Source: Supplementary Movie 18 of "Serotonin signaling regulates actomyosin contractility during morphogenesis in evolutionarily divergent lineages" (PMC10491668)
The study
The authors ask whether serotonin and its receptors have a role in tissue movements and cell mechanics in early embryos, using Drosophila and chick. In chick they culture whole embryos and add a drug that blocks serotonin receptors.

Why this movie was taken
It compares whole chick embryos with and without the drug over the period of gastrulation. Left panel: control with the solvent DMSO. Right panel: Ritanserin, a 5HT2A/2B receptor antagonist, at 200 µM. Embryos were collected at stage XI and cultured at 37 °C on albumin/agarose medium. The paper calls these brightfield images (x5 objective); there is no fluorescent marker, so grey levels do not report a specific protein. The paper distinguishes the embryo proper from the extra-embryonic tissue (area opaca), but neither is labelled in the frames. The printed clock runs from 00:00 to 14:54 (hr:min), about 6 min per frame over 150 frames. Scale bar 500 µm.

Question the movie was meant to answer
How do the shape, size and tissue movements of the embryo over about 15 h compare between control and Ritanserin?

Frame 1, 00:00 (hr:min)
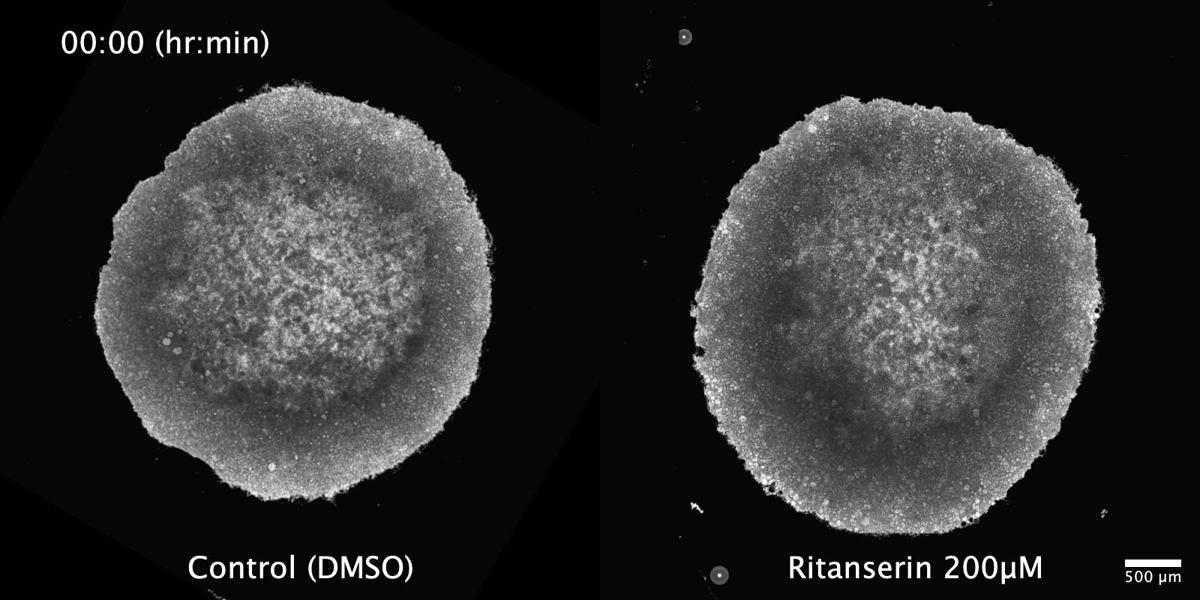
Each disc is a whole chick blastoderm just before gastrulation. At stage XI, a one-cell-thick epiblast spans the centre, while hypoblast forms beneath it from scattered islands and from cells advancing from the posterior margin. The mottled centre in both embryos is probably the area pellucida with this patchy lower layer, and the more even, granular surround is probably yolk-rich area opaca; neither boundary is labelled.

In normal chick embryos, two mechanical systems act together. Epiblast cells at the posterior margin contract and intercalate through myosin II, driving paired vortex-like flows that gather mesendoderm precursors into the primitive streak. Meanwhile, edge cells of the area opaca crawl outward on the vitelline membrane, expanding the disc and tensing it (PMC7511600). 5HT2A/2B receptors are Gq-coupled in other systems and could feed into actomyosin contractility, so Ritanserin tests whether serotonin signalling supports these movements. At 200 µM, off-target effects are possible.

Neither embryo shows a streak or a clear midline axis, consistent with the pre-streak stage. Both are intact and roughly round, about 3.6 by 3.8 mm in the control and 3.7 by 3.9 mm with Ritanserin, whose mottled centre is narrower. These differences precede any recorded response, so later growth should be judged against each embryo's own start.

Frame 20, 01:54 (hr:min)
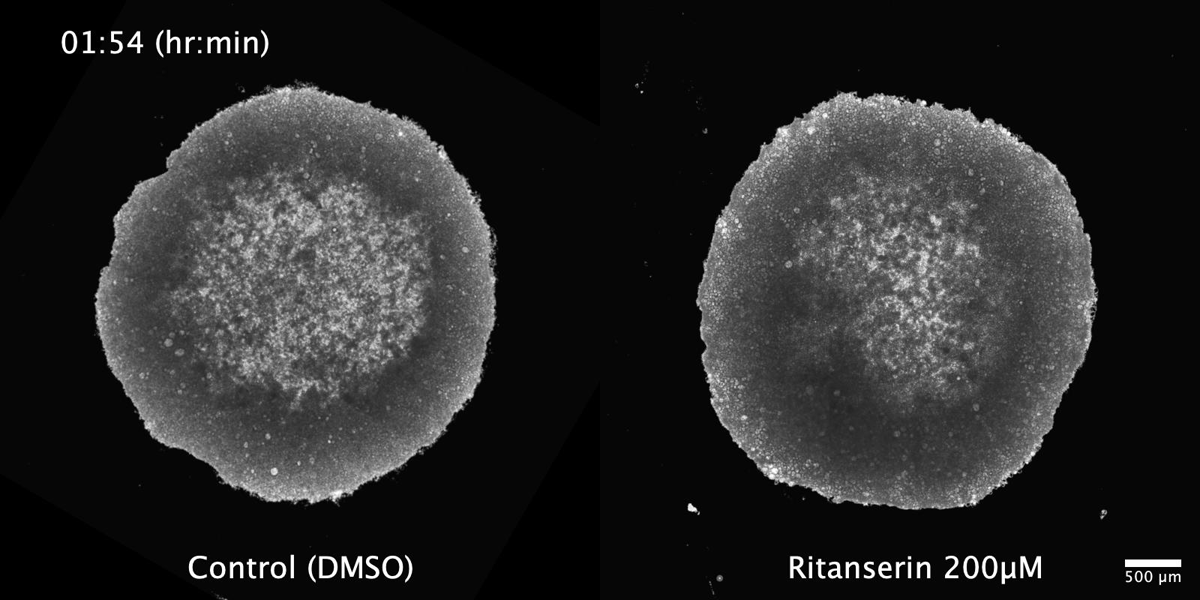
The embryos begin to differ at the area opaca margin, while neither shows a primitive streak. The control's edge creeps out only slightly (about 20 µm across the disc), so its edge cells have probably only started to crawl. The Ritanserin blastoderm draws in by about 240 µm along one side, which flattens, fastest between about 00:30 and 01:15. The tissue behind this rim is pulled in with it: large round cells roughly half a millimetre inside travel 140–180 µm the same way, and tissue about 1 mm deep still moves about 100 µm. A broad sector therefore recoils and is compressed, rather than the rim alone shortening.

Probably the edge cells there lost or never gained firm grip on the vitelline membrane, letting tissue tension pull the sector inward. The two flanks draw in by only about 50 µm each and the far margin advances by a similar amount. Serotonin-receptor block could weaken grip, but patchy attachment after mounting would look the same.

In the control, the mottled centre becomes more clumped and sharply bounded, possibly as hypoblast islands compact and merge; the treated centre stays narrower.

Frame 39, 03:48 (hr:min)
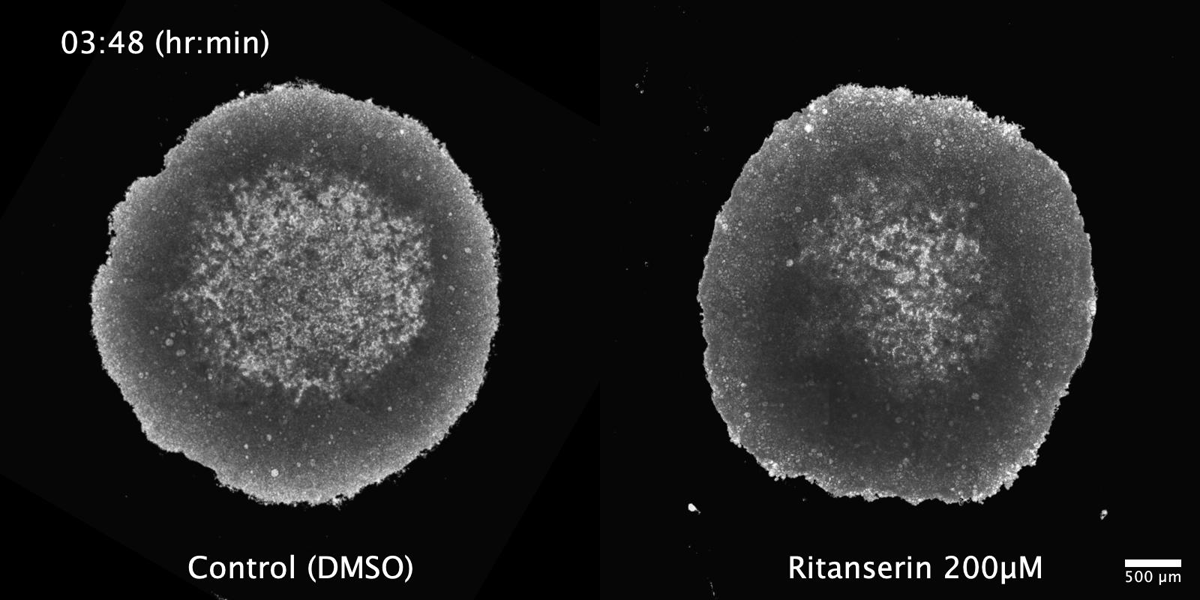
Edge cells of the control area opaca now crawl outward all round, though slowly: the disc gains roughly 50–80 µm in diameter, with its old notches still in place. The Ritanserin blastoderm gains almost nothing overall. One margin advances by about 70 µm and becomes ragged, the opposite margin slips back by about the same distance, and the flanks change less. Tissue behind the slipping margin keeps moving inward, by about 80–115 µm over half the disc, so the earlier recoil continues at a slower pace. The drug has therefore not abolished edge movement; attachment or traction is probably uneven, and tissue tension wins where grip is weakest.

In the treated centre, the mottled material gathers into a coarser, strand-like network and fades along part of its border, suggesting that the presumed lower-layer cells are clustering; inward compression of the sheet could contribute. The control's mottled field keeps its breadth, with a finer texture in its middle, perhaps as hypoblast islands begin joining into a sheet. Neither epiblast shows a streak or paired vortices, so gastrulation itself cannot yet be compared.

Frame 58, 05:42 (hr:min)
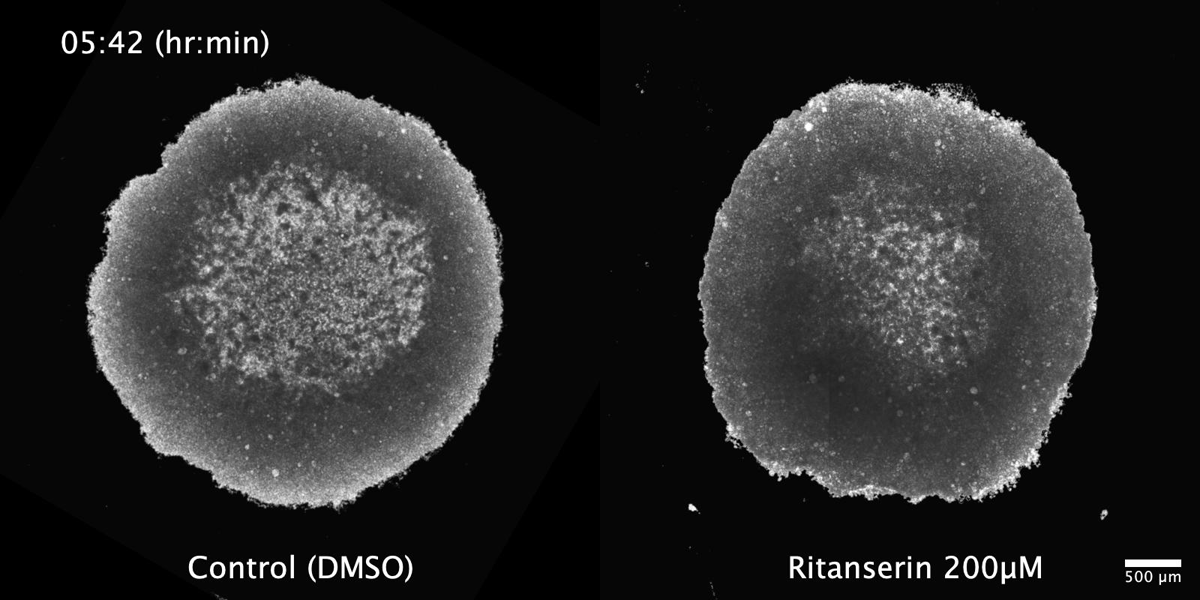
The control area opaca keeps spreading while the treated one stalls. Control edge cells advance on nearly all sides, adding another 60–70 µm or so to the disc's diameter at a slow, steady pace, and the old notches persist. The Ritanserin blastoderm keeps almost the same outline: its ragged margin advances by only a few tens of µm, with what look like loose cells in front of it. The brightest rim tissue in this recording can flip to black, so part of that fringe may still be intact sheet. The retracting side slows to about 30 µm, though tissue behind it still drifts inward by 40–65 µm, so outward traction and tissue tension are probably near balance at the rim, without net spreading.

In the control centre, fine-grained tissue occupies more of the middle while coarser clumps and small gaps remain around it, consistent with hypoblast islands joining into a sheet from within. The treated centre's strand-like network breaks into smaller, fainter grains, so my earlier reading of progressive clustering no longer holds; lower-layer rearrangement or a change in focus could explain this.

Neither epiblast shows a streak yet, so a gastrulation defect cannot be inferred.

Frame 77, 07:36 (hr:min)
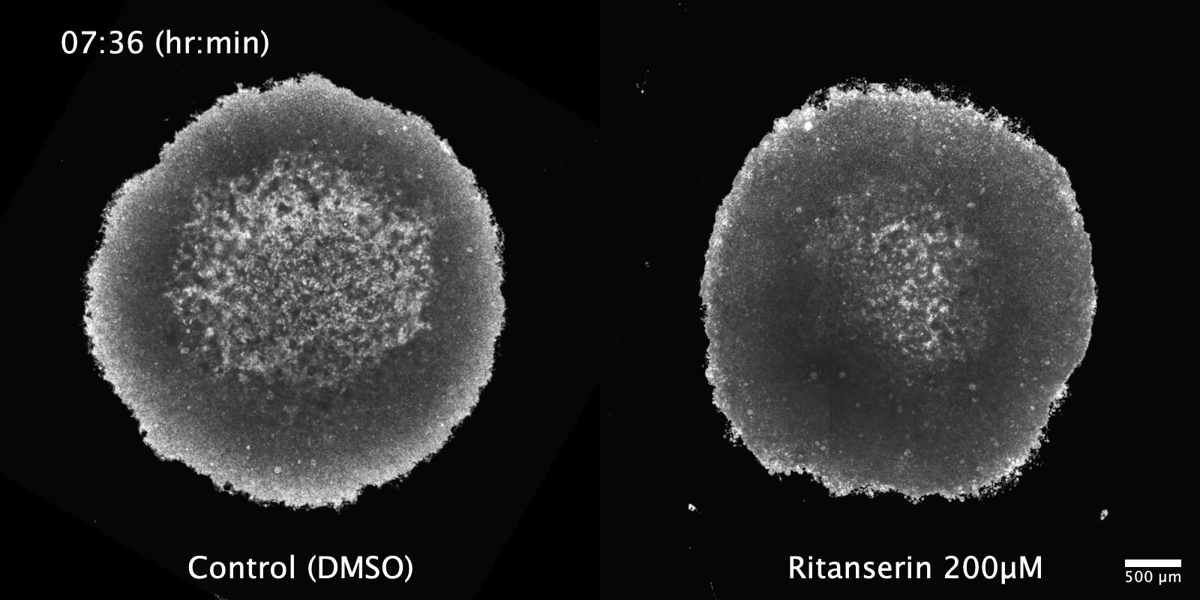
In the control, presumed lower-layer and epiblast tissue starts to move in one direction: material at one side of the mottled field drifts inward toward the opposite border at up to about 25 µm/h, while that opposite border advances by about 100 µm. The movement is concentrated along one radius, with tissue on either side barely moving or drifting slightly back. In normal embryos gastrulation flow begins near the posterior midline before reaching the sides (PMC7511600), so this is probably its first sign, though brightfield cannot separate the layers and hypoblast spreading would look similar.

The area opaca keeps spreading, but more slowly: edge cells add roughly 30–50 µm to its diameter, and the deepest old notch becomes shallower. That fits continued crawling with tension along the rim smoothing its outline, though faster local advance inside the notch would look similar. The Ritanserin blastoderm gains no net width. Its rim brightens and its speckled fringe widens, which may mean thickening or loosening cells, although overexposed rim tissue turning black contributes.

The treated patch continues to shrink and fade, through cell dispersal or loss of contrast, with only a slow general drift. No clear streak appears in either embryo, although the mottling could hide an early one.

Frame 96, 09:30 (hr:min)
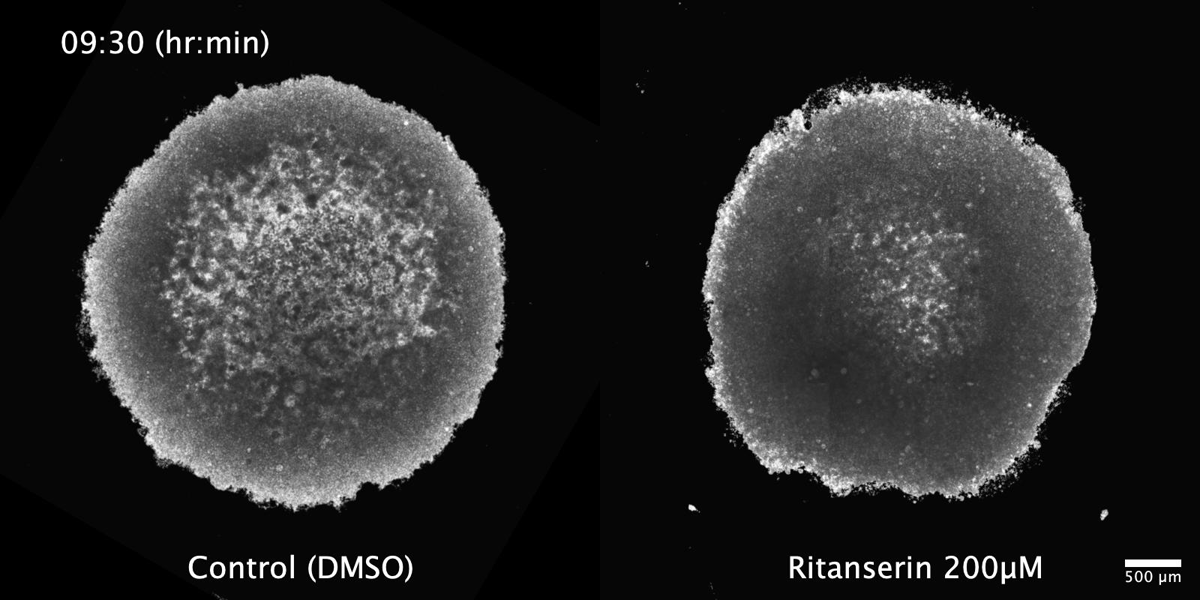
The control begins a clear gastrulation-type movement. Tissue streams along one midline at about 35–50 µm/h, toward the band of coarse clumps, while tissue on both sides curves back and in again, making two mirror-image vortices whose centres lie about 0.9 mm apart. This matches the paired flows that carry mesendoderm precursors to the forming streak in normal chick embryos (PMC7511600), although brightfield cannot say how much of it is epiblast and how much lower layer.

The presumed hypoblast reorganises with it: a fine-grained, compact domain becomes more distinct, bordered ahead by the coarse clumps, while scattered clumps now lie behind the stream and beyond other borders. Islands merging into a sheet as the flow carries them would explain this. The area opaca keeps its slow pace, gaining about 35 µm across, and its rim rounds up as the deepest notch nearly fills in.

The Ritanserin embryo shows no paired flow, only a slow drift below about 20 µm/h. Its margin draws in by roughly 30 µm on several sides as its rim becomes brighter and broader, so edge tissue is probably thickening or rounding up instead of spreading; general toxicity could look similar. Its central grains thin further. Neither embryo shows a convincing streak.

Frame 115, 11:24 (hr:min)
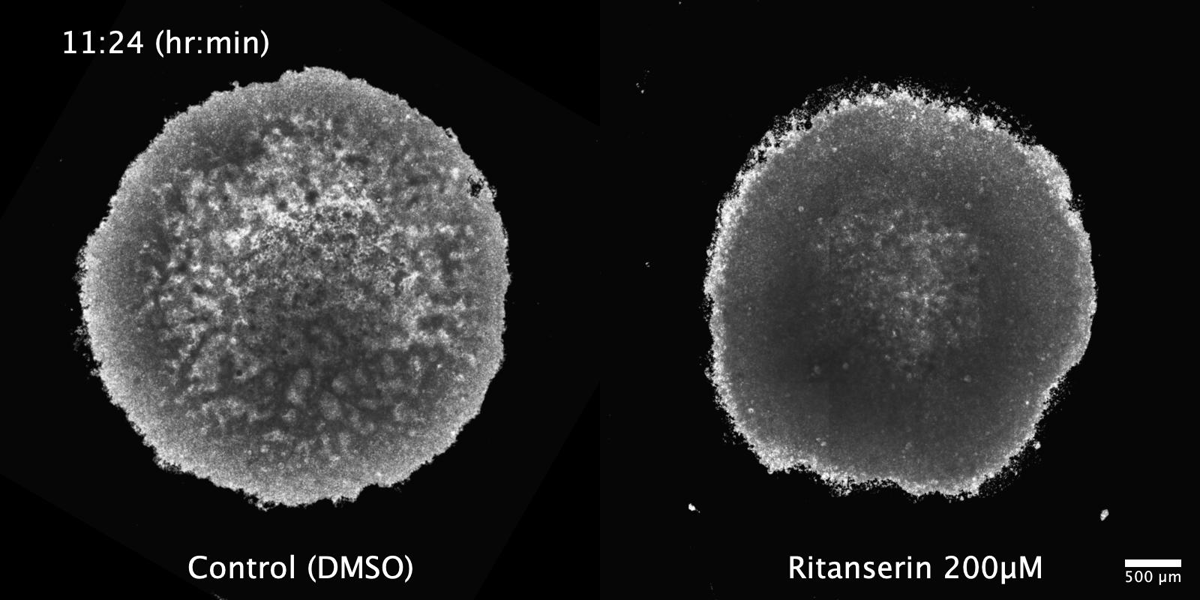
Paired gastrulation flows dominate the control. Midline tissue now moves at about 70–100 µm/h toward the arc of dense clumps, and mirror-image vortices on either side turn about 1 mm apart, faster than before. In normal embryos early streak flow runs from posterior to anterior (PMC7511600), so the arc probably lies anterior and the scattered islands posterior.

The lower layer changes along this axis. The fine-grained domain loses most of its coarse grains posteriorly, leaving a smoother area capped by the arc, while islands enlarge and stand out behind it. A small pit within the arc barely moves, as expected where the stream slows and splits. Hypoblast may be carried forward or thinned there; in normal embryos, endoblast entering from the posterior also displaces it. Control area opaca cells add roughly 60 µm across, about twice the previous gain. A dark spot in a dense clump at the rim is overexposed tissue, not a hole.

The Ritanserin blastoderm gains no width and makes no mirrored vortices, only a drift of about 20–30 µm/h. Its bright rim becomes more speckled, suggesting thickened or loosened edge tissue, though the same overexposure exaggerates the fringe. Its central grains fade further. Neither embryo shows a definite streak.

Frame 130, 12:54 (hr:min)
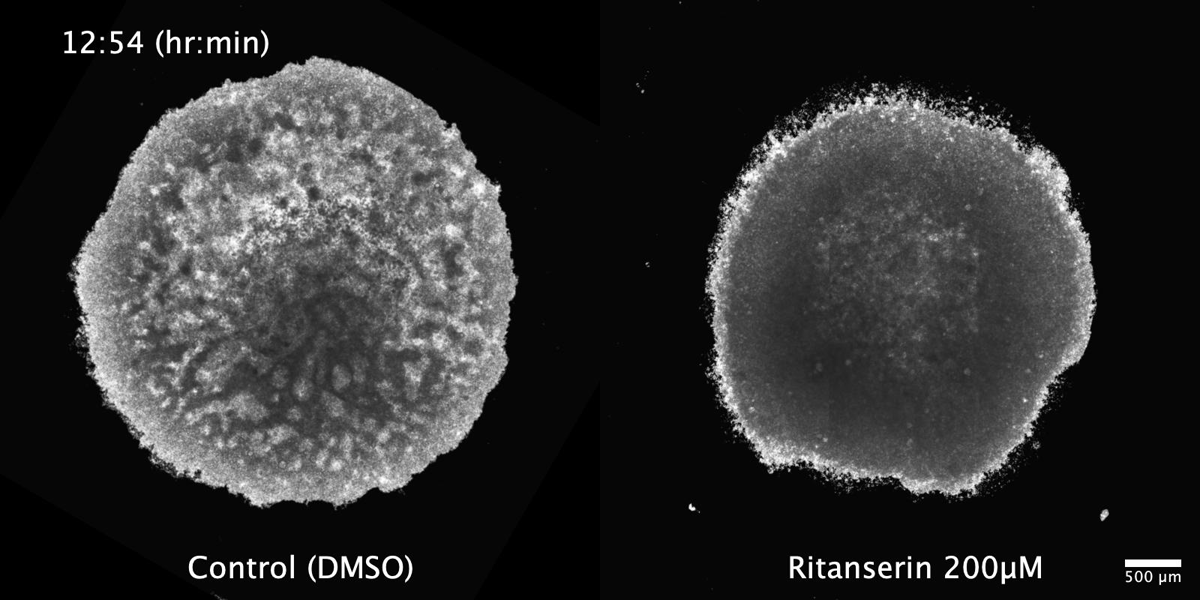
The control's gastrulation flow strengthens: midline tissue advances about 190 µm in 1.5 h, reaching 120–150 µm/h, and the two flanking vortices speed up with it. Tissue from both sides of the posterior half is drawn toward the midline before turning anteriorly. The dense arc and its pit hardly shift because the stream slows ahead of it and spreads sideways, so tissue probably accumulates or leaves the plane there.

The smoother central area clears further, faint curved strands appear in it, and the islands behind it elongate and point toward it, as expected if the converging flow stretches them; disc expansion could add to this. There is no clear streak, although this convergence is the movement that normally builds one (PMC7511600). The area opaca also speeds up, adding roughly 110 µm to the disc's width, and coarse mottling now reaches closer to the rim.

The Ritanserin blastoderm gains no width and has no mirrored vortices. Weak tissue drift of up to about 45 µm/h heads obliquely inward from one side, but its faint texture makes this less certain. Its rim stays bright and speckled, consistent with thickening, failing cohesion or toxicity. Its central grains become dimmer and more even, probably through dispersal, though stitched-image shading and focus limit that reading.

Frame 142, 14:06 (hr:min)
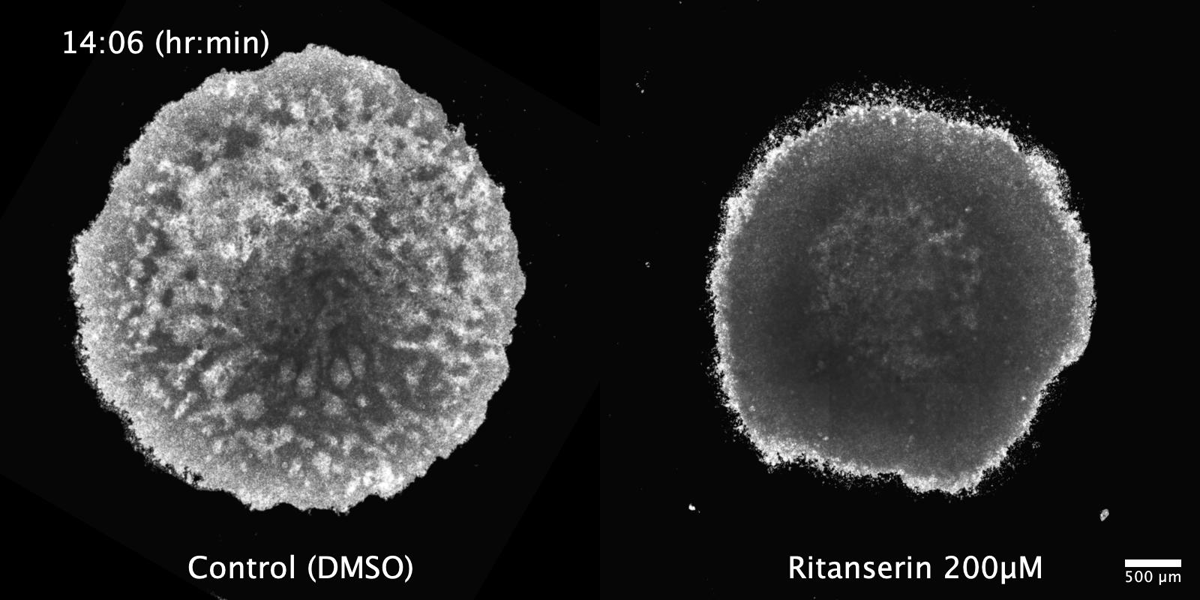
In the control, gastrulation flow reaches about 140–160 µm/h along the midline, between vortices about 1 mm apart. In the cleared area, the curved strands give way to a faint, straighter strand running along that midline toward the elongated islands. Its place in the stream makes an early primitive streak the likeliest reading, with tissue converging from both sides and extending anteriorly; a fold of lower layer remains possible, since no groove is visible and in other experiments paired flows can arise without streak extension (PMC11087055).

The dense arc ahead of it loosens: its coarse clumps fade into finer tissue while its small pits stay recognisable, which fits presumed hypoblast clumps flattening into a sheet. The area opaca spreads faster still, adding roughly 90 µm across one axis and 160 µm along the other to reach 4.1–4.2 mm. Gaps in the mottled tissue near the rim shift outward with it and some widen, as expected if that tissue is being stretched.

The Ritanserin blastoderm nearly keeps its outline, with a speckled fringe still around its bright rim. Its centre shows only weak, one-sided drift and no midline. Its central grains settle into a faint mesh, so simple dispersal, as I suggested earlier, is not the whole explanation.

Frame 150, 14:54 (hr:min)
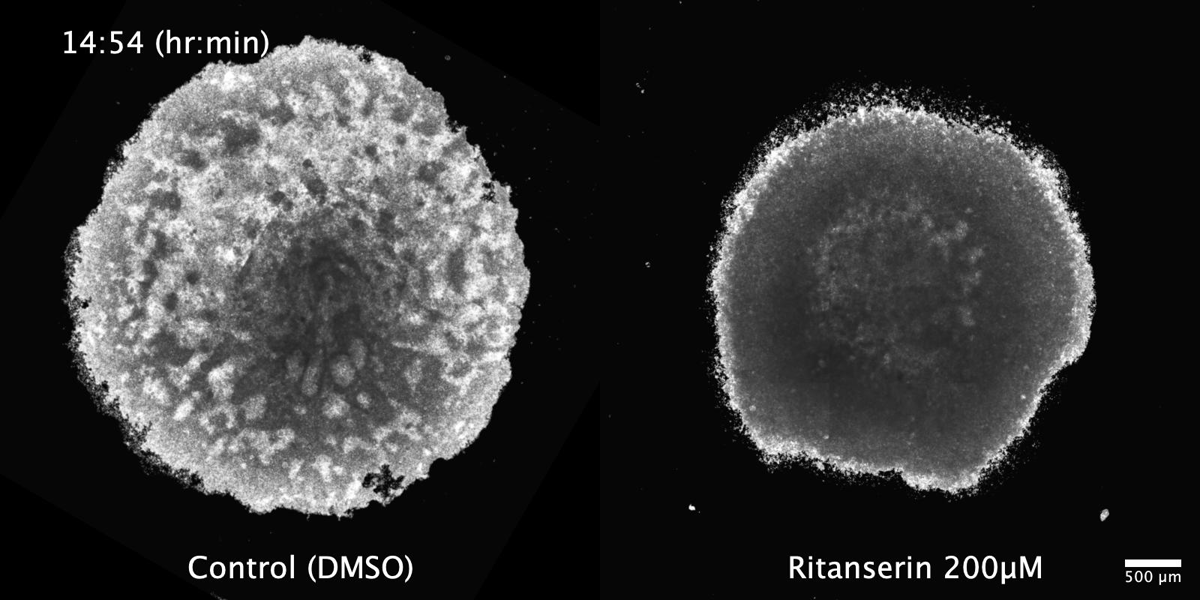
The control is still gastrulating and spreading. Midline tissue keeps streaming anteriorly at about 140–160 µm/h between the two vortices, and the area opaca adds about 60–110 µm across in 0.8 h, its fastest pace so far. The holes that appear in dense tissue near the rim are overexposed patches turned black, the largest within one frame, so they are no sign of tearing and edge cells still hold the disc out.

The cleared centre gains a sharper border, with a straight crease along one flank, perhaps where sheet meets thicker tissue. The central strand persists on the flow's midline and lengthens slightly toward a dark curved band. That favours an early streak, though a lower-layer strand remains possible.

The Ritanserin blastoderm holds its outline, and its central mesh stands out slightly as a ring, without a streak or paired vortices. Over 15 h, the control widened from about 3.6 to 4.2 mm, while the treated embryo narrowed by about 0.15–0.2 mm, even counting its fringe. Blocked edge traction, together with blocked contractility in the epiblast, could explain both the lost spreading and the lost flow, but so could toxicity, with one embryo each.

